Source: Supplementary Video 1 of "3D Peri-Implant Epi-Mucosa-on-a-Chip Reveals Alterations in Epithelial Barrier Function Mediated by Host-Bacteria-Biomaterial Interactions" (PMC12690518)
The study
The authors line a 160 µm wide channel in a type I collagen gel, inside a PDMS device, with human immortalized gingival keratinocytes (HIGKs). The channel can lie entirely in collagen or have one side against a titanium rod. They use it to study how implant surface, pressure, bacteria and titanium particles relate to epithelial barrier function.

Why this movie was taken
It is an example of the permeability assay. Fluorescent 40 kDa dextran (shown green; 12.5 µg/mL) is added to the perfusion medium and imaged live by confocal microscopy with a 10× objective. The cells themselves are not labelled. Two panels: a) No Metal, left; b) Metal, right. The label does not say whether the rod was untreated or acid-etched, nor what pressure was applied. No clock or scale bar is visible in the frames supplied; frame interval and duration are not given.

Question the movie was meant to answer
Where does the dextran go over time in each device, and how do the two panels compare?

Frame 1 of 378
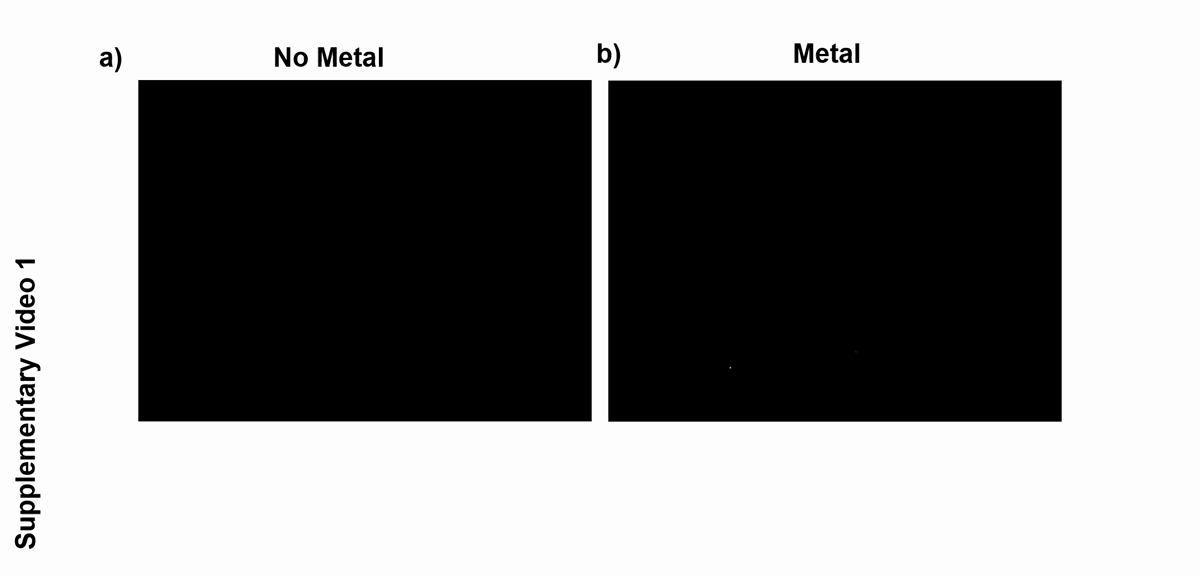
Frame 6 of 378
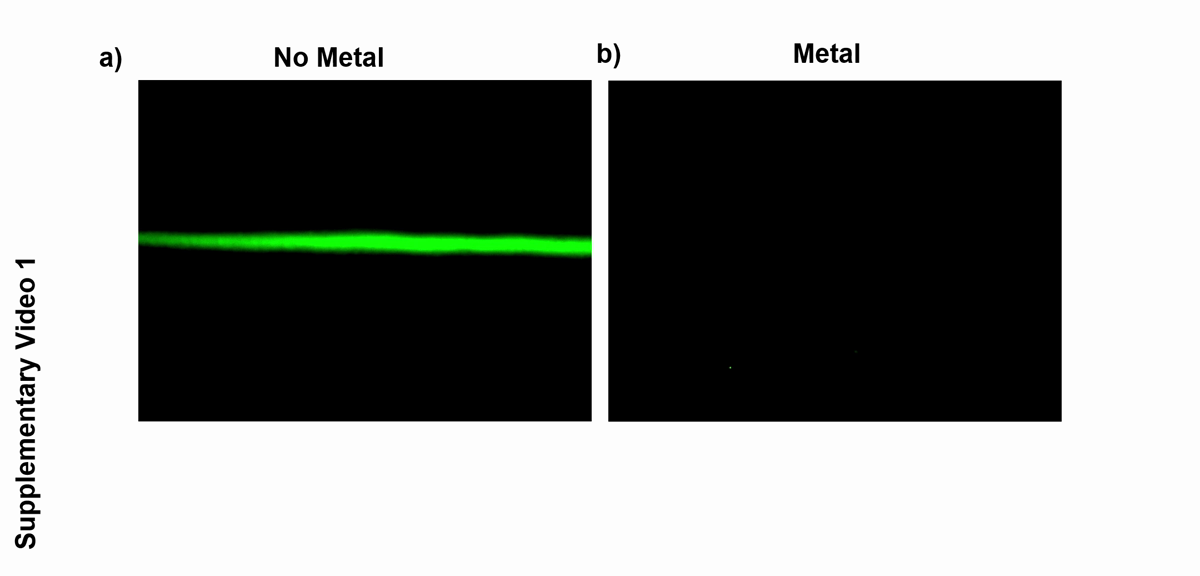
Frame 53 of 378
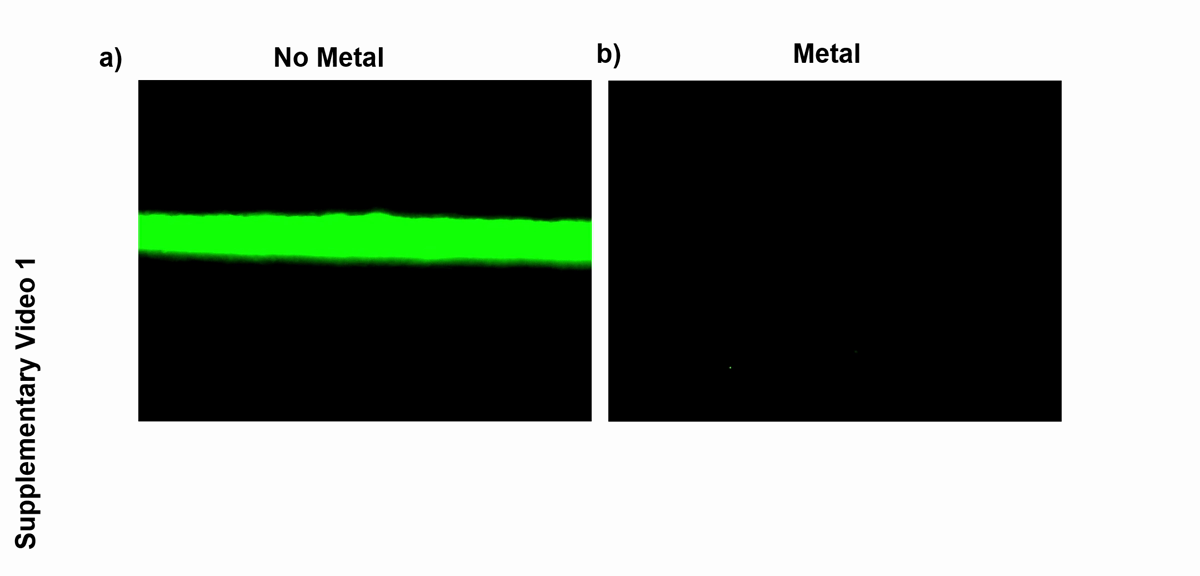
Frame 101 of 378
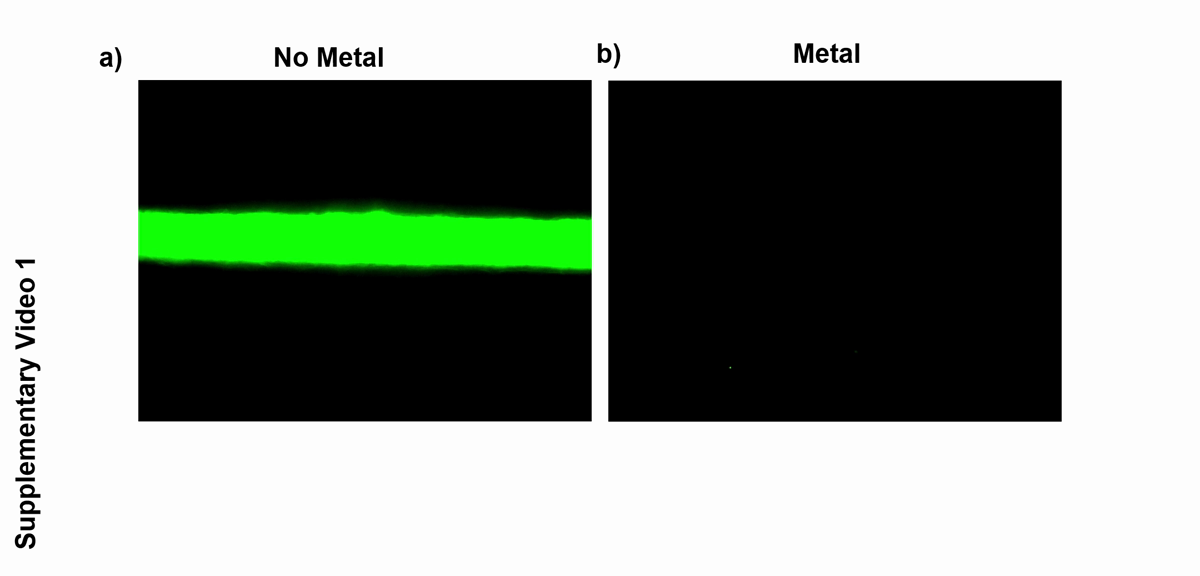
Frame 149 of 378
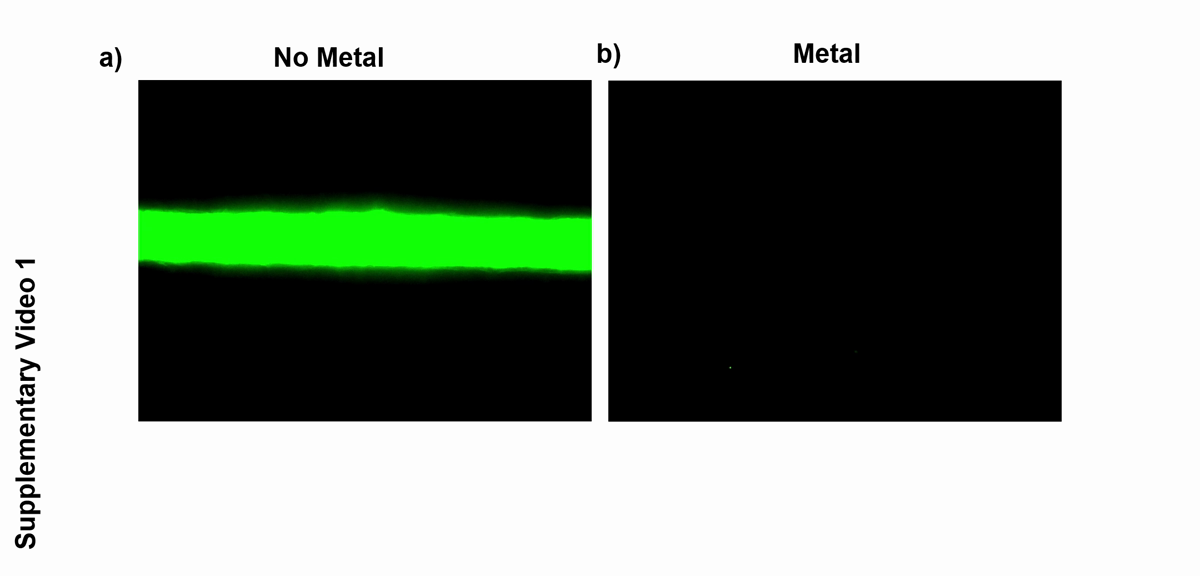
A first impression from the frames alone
The speck field is dark before tracer arrives and lights up only with dextran, so it is not simply laser glare from bare metal. Seen: until frame 192 this side shows only two pinpoints. From frame 210 many patches and specks brighten at fixed positions, blurred near the lumen and sharper farther away. Inference: direct excitation backscatter from titanium should have been visible before tracer arrived, if the settings were constant and the early image is a real pre-tracer frame. That leaves dextran held in pits, crevices or debris along the gel-metal boundary, dextran bound to or taken up by keratinocytes there, or lumen fluorescence redirected by a rough surface. If it is real tracer, the sharper far specks would mean dextran reaches the interface well beyond the lumen, outside the intended seal. The earlier notes did not use the dark baseline to separate these options.

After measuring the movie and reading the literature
Metal-side specks glow only after tracer arrives
In one gum-tissue chip with a titanium rod, 157 of 158 fixed specks on the metal side were black until fluorescent dextran filled the channel, so they are not plain laser glare, but the movie cannot tell tracer leaked along the rod from tracer light bounced off rough metal.

The cause of the speckled glow beside the titanium rod could not be tested: it needs unsaturated raw images, a washout, a z-stack and a cell-free rod, none supplied. What can be checked is whether the glow needs tracer, and it does. Of 158 fixed specks in this one Metal panel, 157 are black in every pre-tracer frame sampled, and none is lit when a thin strip of lumen is already bright. One pinpoint keeps its brightness across tracer arrival, so no gain change made the specks appear. They do not move, and the No Metal panel and the collagen side have none. Plain laser glare is excluded above the display's black floor; fainter glare may hide below it.

Where the light comes from is open. If dextran diffused outward to the specks, far ones should lag. On the collagen side, time to a set fraction of final brightness rises 3 to 4 steps per 10 pixels; on the metal side it rises 0.6 to 0.8, and injected lags are recovered. The specks share nearly one time course, close to that of the growing halo, though a plain square root of time fits equally well. This favours light from dextran elsewhere, redirected by rough metal, or a gap filled fast by flow.

Several measurements go against simple redirection. Only 4 of 158 specks are lit at the first image in which the lumen is saturated from end to end; 126 are lit by step 10, and all 158 still rise after step 20. First patches are islands apart from the lumen and begin in the right-centre. A lag fit, itself unreliable, put far specks slightly later. Against a gap spreading from the right-centre, specks of matched brightness at the left end are not late. Black clipping and saturation blur all of these.

The blur-to-sharp gradient fits a round rod sloping through the focal plane, so sharp far specks are not evidence that tracer reached them.

The parts of the paper read do not mention specks or a gap. Figs 6a and 8a show related texture beside metal in some conditions; Figs 4a and 5a do not. Rat work with a 40 kDa tracer already shows penetration beside titanium.

I put redirected or out-of-focus dextran light at 45% and boundary dextran at 42%: close to undecided. The useful point is methodological and limited to this device: brightness beside the metal here should not be read as epithelial permeability alone.

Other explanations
1) Real dextran in a film, crevice or pits along the gel-metal boundary (about 42%). For: staggered onset and continued growth; first patches are islands apart from the lumen (x 180-240, frame 211: 0.2-0.6 at rows 200-206, 9-12 at rows 218-242); they begin in the right-centre (lit pixels by x quartile 0/54/241/123); a 40 kDa tracer penetrates beside titanium in rats. Against: almost no outward lag, so it needs fast flow, since the in-gel front advances at d^2/4t of about 29-36 px^2 per step and 100 px would need about 70 steps (inference), while the row mean at 101 px passes 8 by step 16; at matched brightness the left end is not late, only the right quarter is (e.g. 11.2 v 7.0-8.6 steps), which does not match a simple spread from right-centre.
2) Dextran bound to or taken up by keratinocytes (about 5%). For: fixed spots. Against: specks lie far from the single cell tube of Fig 2d. Cells unlabelled; untested.
3) Display or codec artefact, about 5%: keyframes change faint pinpoints, but would not make a one-sided, drift-free growing pattern.
4) Laser glare or autofluorescence, about 3%: excluded above the black floor.

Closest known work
Nearest opened: PMC7254254 (passages). HRP of about 40 kDa penetrates about 1.3 mm beside untreated titanium implants in rats, less with Ca or Zn treatment. Same: similar-sized tracer beside titanium. Differs: in vivo, 60 min, fixed sections. Left as new here: only the live sequence (dark, then fixed specks with little distance lag) in one chip, cause untested.
PMC12690518 (source, opened): same assay; reports about 10-fold leakiness with untreated rods; specks not discussed in the parts read.
PMC8812907 (opened, passages): engineered gingiva and abutment seal; no dextran time-lapse in those passages.
PMC11747509 (opened, passages): review of periodontal chips; no optical control for metal found.
PMC4037604 (listing only): rhodamine leakage at the implant-abutment joint, another interface.
Searches for metal reflection or scatter artefacts and gel-wall gap leakage gave no direct match; that metal redirects fluorescence is general knowledge, not tested from a paper.

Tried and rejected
Partial correlation of timing with distance given brightness (-0.79): discarded, because the brightness-adjusted regression failed its positive control (injected lags still read negative; collagen read near zero). The matched-brightness bins in a check share this weakness and are only weak evidence.
Scale-clip-lag fit: gave later lag for farther specks (median -1.0 near to +1.5 steps far, rho 0.48), which goes against purely instantaneous light; it did not rank collagen rows sensibly, so not relied on.
No-lag scale-and-clip model: fitted artificially delayed data as well, so it cannot decide.
Left end looks late in block means (x 0-55 at 0.10 of final at step 10, x 224-279 at 0.37), but it is dimmer and the lag is not seen at matched brightness.
No micrometre or second values: scale and frame interval are not given.

